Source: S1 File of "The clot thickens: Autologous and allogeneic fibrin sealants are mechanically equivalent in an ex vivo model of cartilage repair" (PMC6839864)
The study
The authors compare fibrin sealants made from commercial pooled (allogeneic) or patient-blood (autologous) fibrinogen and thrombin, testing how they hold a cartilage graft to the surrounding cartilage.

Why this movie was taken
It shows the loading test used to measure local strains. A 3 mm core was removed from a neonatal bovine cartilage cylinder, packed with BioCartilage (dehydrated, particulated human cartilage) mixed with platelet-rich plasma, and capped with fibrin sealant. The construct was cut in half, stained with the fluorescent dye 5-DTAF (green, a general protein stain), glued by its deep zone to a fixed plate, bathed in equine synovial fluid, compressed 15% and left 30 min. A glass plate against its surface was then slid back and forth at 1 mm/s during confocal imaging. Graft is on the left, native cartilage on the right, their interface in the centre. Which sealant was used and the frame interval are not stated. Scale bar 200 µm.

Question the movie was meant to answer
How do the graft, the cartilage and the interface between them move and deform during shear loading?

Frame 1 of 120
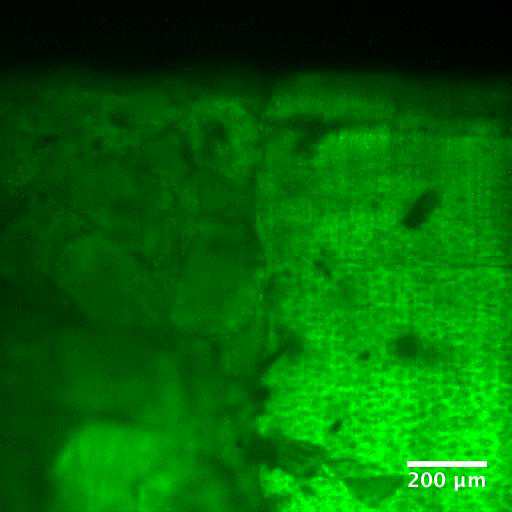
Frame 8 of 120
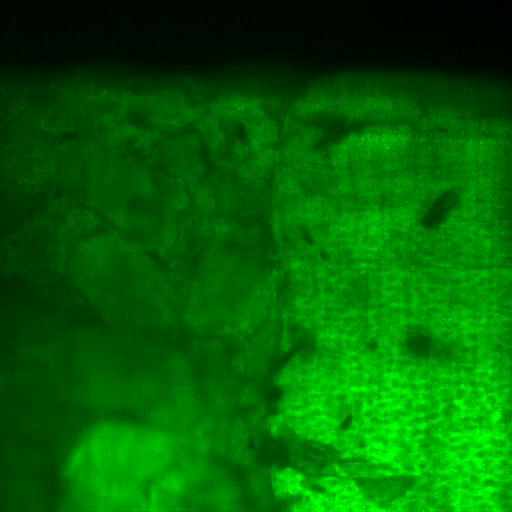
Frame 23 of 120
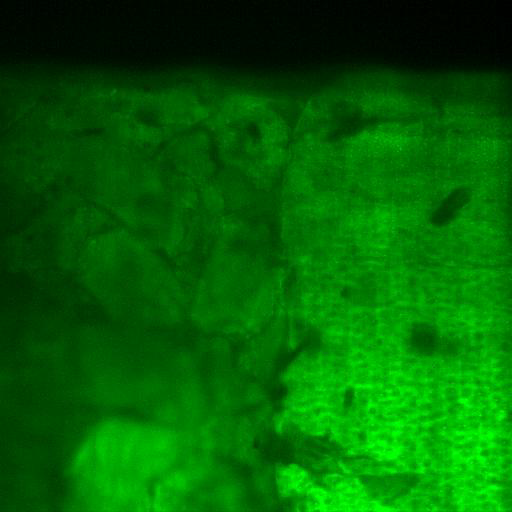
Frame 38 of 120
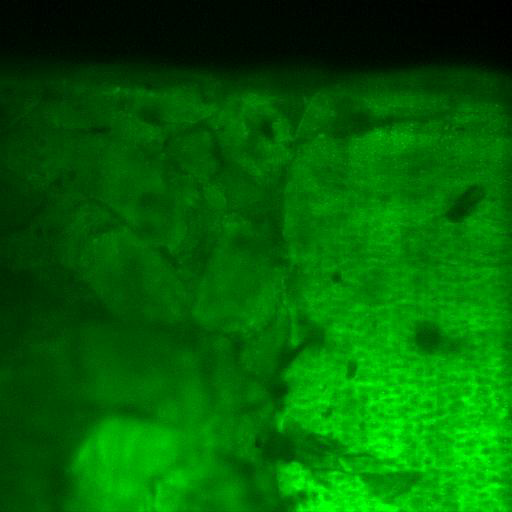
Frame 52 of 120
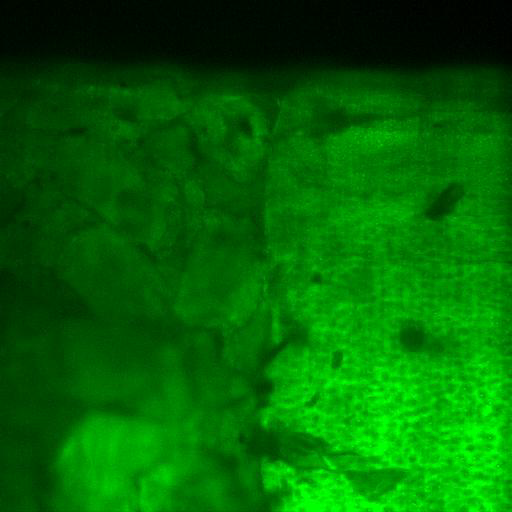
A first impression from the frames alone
The pits do not return after one cycle, although the matrix does. Frames 1 and 120 match in lateral position within about 10 µm and in stroke direction, but the pits do not match. Followed frame to frame, the elongated pit ends about 105 µm nearer the surface relative to the deep void, and about the same relative to the edge notch. The pit nearer the void ends about 80 µm nearer the surface. Their sideways offsets are opposite: the first moves roughly 20 µm away from the seam, the second roughly 20-35 µm toward it. My summary said the drift reverses with the stroke, but only part of it does. Inference: if the pits are slanted canals cut by the optical section, the tissue has a net movement out of plane that in-plane tracking misses, and the different directions are their different slants. Loose debris carried along the cut face would also fit. Distances are approximate, read from contact sheets.

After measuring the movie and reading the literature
Drifting dark pits look like debris, not holes
In one clip of about one back-and-forth stroke, the cartilage returns to its place cell by cell but two small dark spots, tracked throughout, end up about 0.1 mm away, so they are probably not holes in the tissue but loose specks lying over its cut face.

What cannot be tested comes first: there is one movie, about one cycle and no z-stack, so the depth, nature and driving force of the dark spots are inferred.

Cartilage sheared by a sliding plate should return to its starting shape, and anything embedded in it should return too. The first reader noticed that small dark pits did not. That is correct for 2 of 2 pits followed through the clip. Once the last frame is aligned to the first, 93 of 93 pit-free cartilage patches lie within one pixel, 2.5 µm, of where they began. The pits do not: the elongated one is 111 µm nearer the joint surface and 32 µm further from the seam, the other 83 µm nearer the surface and 28 µm closer to the seam. Tracks run forward and backward meet, so identities were not swapped.

The reader's main inference, slanted canals cut by a section that has moved out of plane, is not supported. With the pits masked, the cell pattern beside the elongated pit matches frame 1 at 0.80 or better in every later frame tested, while that pit travels up to 158 µm; the chance level is about 0.1. Around the second pit the match dips to 0.62 and recovers to 0.90. Other areas lose more correlation mid-cycle, so some tilt or defocus is likely, but the section is back at the end when the pits are not. Undisturbed cells are also visible where the elongated pit will later sit.

The reader's second suggestion, loose debris, fits better. Two of two bodies that reach the seam in frames 10-13 are followed by dark spots on the graft side, about 25-65 µm past the edge. A hole in cartilage could not do that. This test has limits: a stricter threshold misses the spots, bodies reappearing at the seam near frames 61-63 were not detected on the graft first, and neither tracked pit crosses. The specimen hangs in synovial fluid above the objective, so unstained crumbs there could block light and look like pits. Rise, partial return and stillness follow the loading, but flow and rubbing are not separated.

The paper does not mention these bodies in the passages read, the figures of this experiment or the supplements. The nearest similar study opened, PMC13648577, shows none in the passages returned. Image correlation could follow such debris locally instead of tissue; any effect on the published strains is untested. This is most likely an imaging contaminant.

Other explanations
(a) Slanted canals cut by a section that has moved out of plane (reader's main inference): about 4%. For: correlation drops mid-cycle in some areas; neonatal cartilage has canals (established knowledge). Against: texture beside P1 holds at 0.80 or more throughout and both corridors are 0.90-0.93 at frame 120; opposite net sideways offsets would need differently slanted canals with no net change of plane. (b) Tracking swaps: about 1%; forward and backward tracks meet for 2 of 2. (c) Unrecovered cartilage deformation: about 1%; 93 of 93 patches return. (d) Dirt fixed to cover glass or optics: about 1%; 3 of 3 tracked bodies move 129-173 µm in the camera frame. (e) Debris dragged by contact with the cut face rather than carried in fluid: about a third of the favoured reading. For: shared lateral motion with the tissue and stillness in the left-hand hold; against: continued climbing in the right-hand hold with little sideways tissue motion. Not separable here.

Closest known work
Nearest opened: PMC6839864 (the source; large passages read): same movie and method; it reports tissue strains, not moving dark bodies. PMC13648577 (opened, keyword passages): same kind of rig (TDIS, 5-DTAF, 10x, inverted confocal, neonatal bovine cartilage) but glued at both ends in PBS; passages returned track tissue and none mention debris. PMC11368899 (opened, keyword search; no match): fibrin sealant mechanics and friction. Not opened, abstract openings only: PMC12185574 (sliding-driven fluid recovery in cartilage) and PMC6316184 (net flow from oscillation). What is left as new is only a description of debris drift in this one clip, an imaging contaminant; the search was limited, so absence from print is not established.

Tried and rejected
Raw void-centred correlation understated matrix return because local shear and pits lay in the boxes. My first report read the fall to 0.06-0.25 in a right-hand box as proof that the measure detects plane change; withdrawn, because texture beside P1 stays at 0.81 at frame 45, so the fall may be misregistration, local tilt or defocus. My first report also said bodies are seen coming back from the graft side; narrowed to bodies reappearing at the seam, since none is detected on the graft beforehand. The strict-threshold seam test found none on the graft; a graft-registered test with a lower threshold found the two outward ones, and its threshold was set after the first failed. Later dark readings in frames 64-68 of that test (-9 to -10%) are at scattered places and not counted.

